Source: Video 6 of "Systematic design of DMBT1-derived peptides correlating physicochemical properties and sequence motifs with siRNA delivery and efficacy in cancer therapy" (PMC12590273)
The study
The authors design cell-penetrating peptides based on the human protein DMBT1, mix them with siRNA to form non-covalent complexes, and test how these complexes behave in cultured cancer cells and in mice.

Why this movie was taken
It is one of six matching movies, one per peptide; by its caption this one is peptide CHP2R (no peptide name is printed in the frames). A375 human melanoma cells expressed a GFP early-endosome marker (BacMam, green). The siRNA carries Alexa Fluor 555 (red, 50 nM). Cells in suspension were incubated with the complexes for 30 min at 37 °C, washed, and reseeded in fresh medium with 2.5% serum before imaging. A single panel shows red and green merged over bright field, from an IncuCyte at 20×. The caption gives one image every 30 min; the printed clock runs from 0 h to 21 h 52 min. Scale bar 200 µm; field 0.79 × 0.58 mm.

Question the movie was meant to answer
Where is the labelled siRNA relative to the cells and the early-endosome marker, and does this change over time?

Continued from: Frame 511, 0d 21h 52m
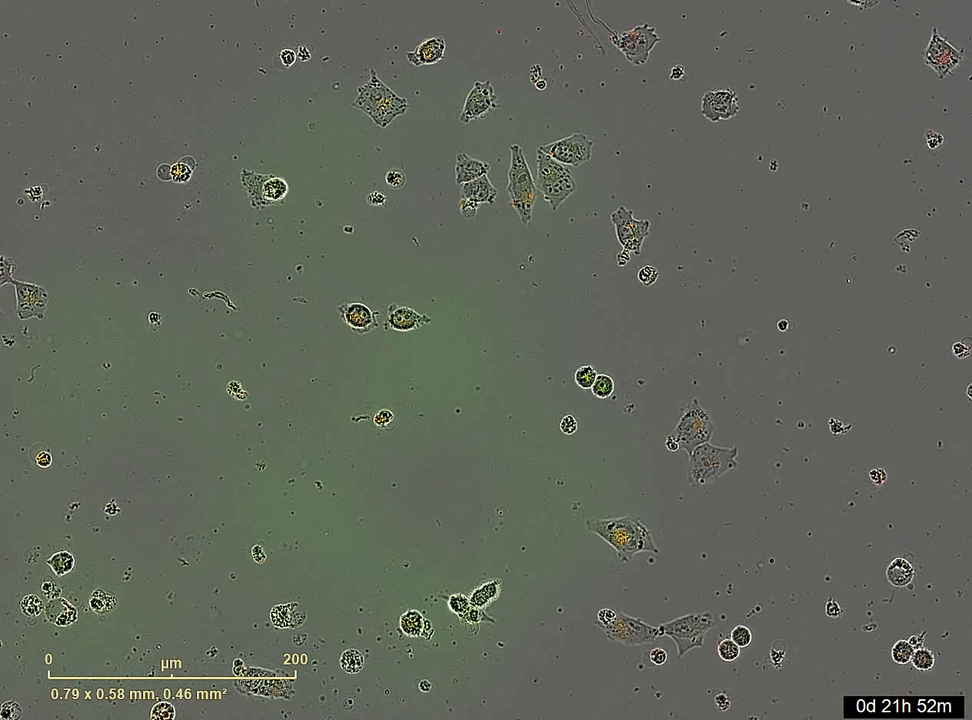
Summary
A375 melanoma cells took up or bound CHP2R–siRNA complexes during a 30-minute pulse, then carried that load through reattachment, migration and division. At 0 h, Alexa 555 already marked many cells, as rim patches on some round ones and as clusters near the nucleus in spread ones. Over the first 2 h, attached cells flattened, and scattered signal gathered beside the nucleus in some, consistent with dynein-driven endosome transport. Known trafficking would take this cargo into late endosomes and lysosomes, though neither was labelled.

From about 4 h, loaded cells were replaced by touching round pairs. The first pair had re-spread by 8 h, each cell holding siRNA near its nucleus; one of those daughters apparently divided again by 15 h 51 min and the other by 21 h 52 min. A pair left of centre formed by 9 h 51 min, and several more cells rounded or divided between 14 and 22 h. Division should therefore dilute each cell's dose. Two weakly labelled cells apparently died by 8 h, a strongly loaded one rounded by 12 h 58 min and later bore large clear blebs, and many small round cells never spread. From about 6 to 8 h, a GFP-channel signal emerged over siRNA stores and strengthened. At 21 h 52 min most spread cells still held compact or punctate siRNA.

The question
The movie answers this partly. Labelled siRNA is mostly cell-associated from 0 h. In spread cells it gathers near the nucleus within about 2 h and stays clustered or punctate to 21 h 52 min, moving with cells and appearing in presumed daughters (4 h 9 min to 8 h; 9 h 51 min to 16 h 41 min). This favours vesicular retention without obvious cytosolic release, but a small, dim escaped fraction could be missed.

The relation to the marker does change over time. Besides a broad background haze, which belongs to the imaging field, a GFP-channel signal builds up over the siRNA: no larger cluster had it at more than half its Alexa 555 strength at 0 h, 6 of 18 did at 14 h 25 min and 16 of 20 at 21 h 52 min. Averaged over siRNA-bearing areas of the merged display it rose about threefold while Alexa 555 did not rise, which argues against simple bleed-through. The HE25 and HCRRGD movies show a similar rise, so it is not special to CHP2R. It fits marker accumulating where the siRNA is stored, but autofluorescence is not excluded and shared vesicles are not resolved, so early-endosome colocalization is suggested rather than established.

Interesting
1. Division passes siRNA stores to daughters, and one lineage probably divided twice in 22 h, so proliferation may shorten silencing by dilution. I am fairly confident of inheritance, but not of how equal it is; an apparently unequal split looked weaker once the cells flattened. Lineage tracking with integrated Alexa 555 per daughter, plus a silencing reporter and a division-blocked control, would test this.

2. Many round cells never spread yet still carry Alexa 555 at the end. They are probably dead, so bulk uptake measurements could count siRNA that no living cell can use. Three I followed lost about half their signal without dividing, so fading, loss or bleaching must be separated from dilution. I am moderately sure. A viability dye, annexin V and peptide-free or siRNA-free replated controls would show whether they are dead and whether treatment contributes.

3. The two daughters of the first division inherited similar siRNA, yet by 8 h only one had a strong GFP-channel signal over it, and that signal passed to both of its own daughters. Three never-spread round cells gained little, though another gained more. This could be marker expression differing between sisters, or autofluorescent lysosomes; I lean slightly toward marker. Cells without BacMam, spectral imaging, and confocal imaging with EEA1 and LAMP1 would separate these.

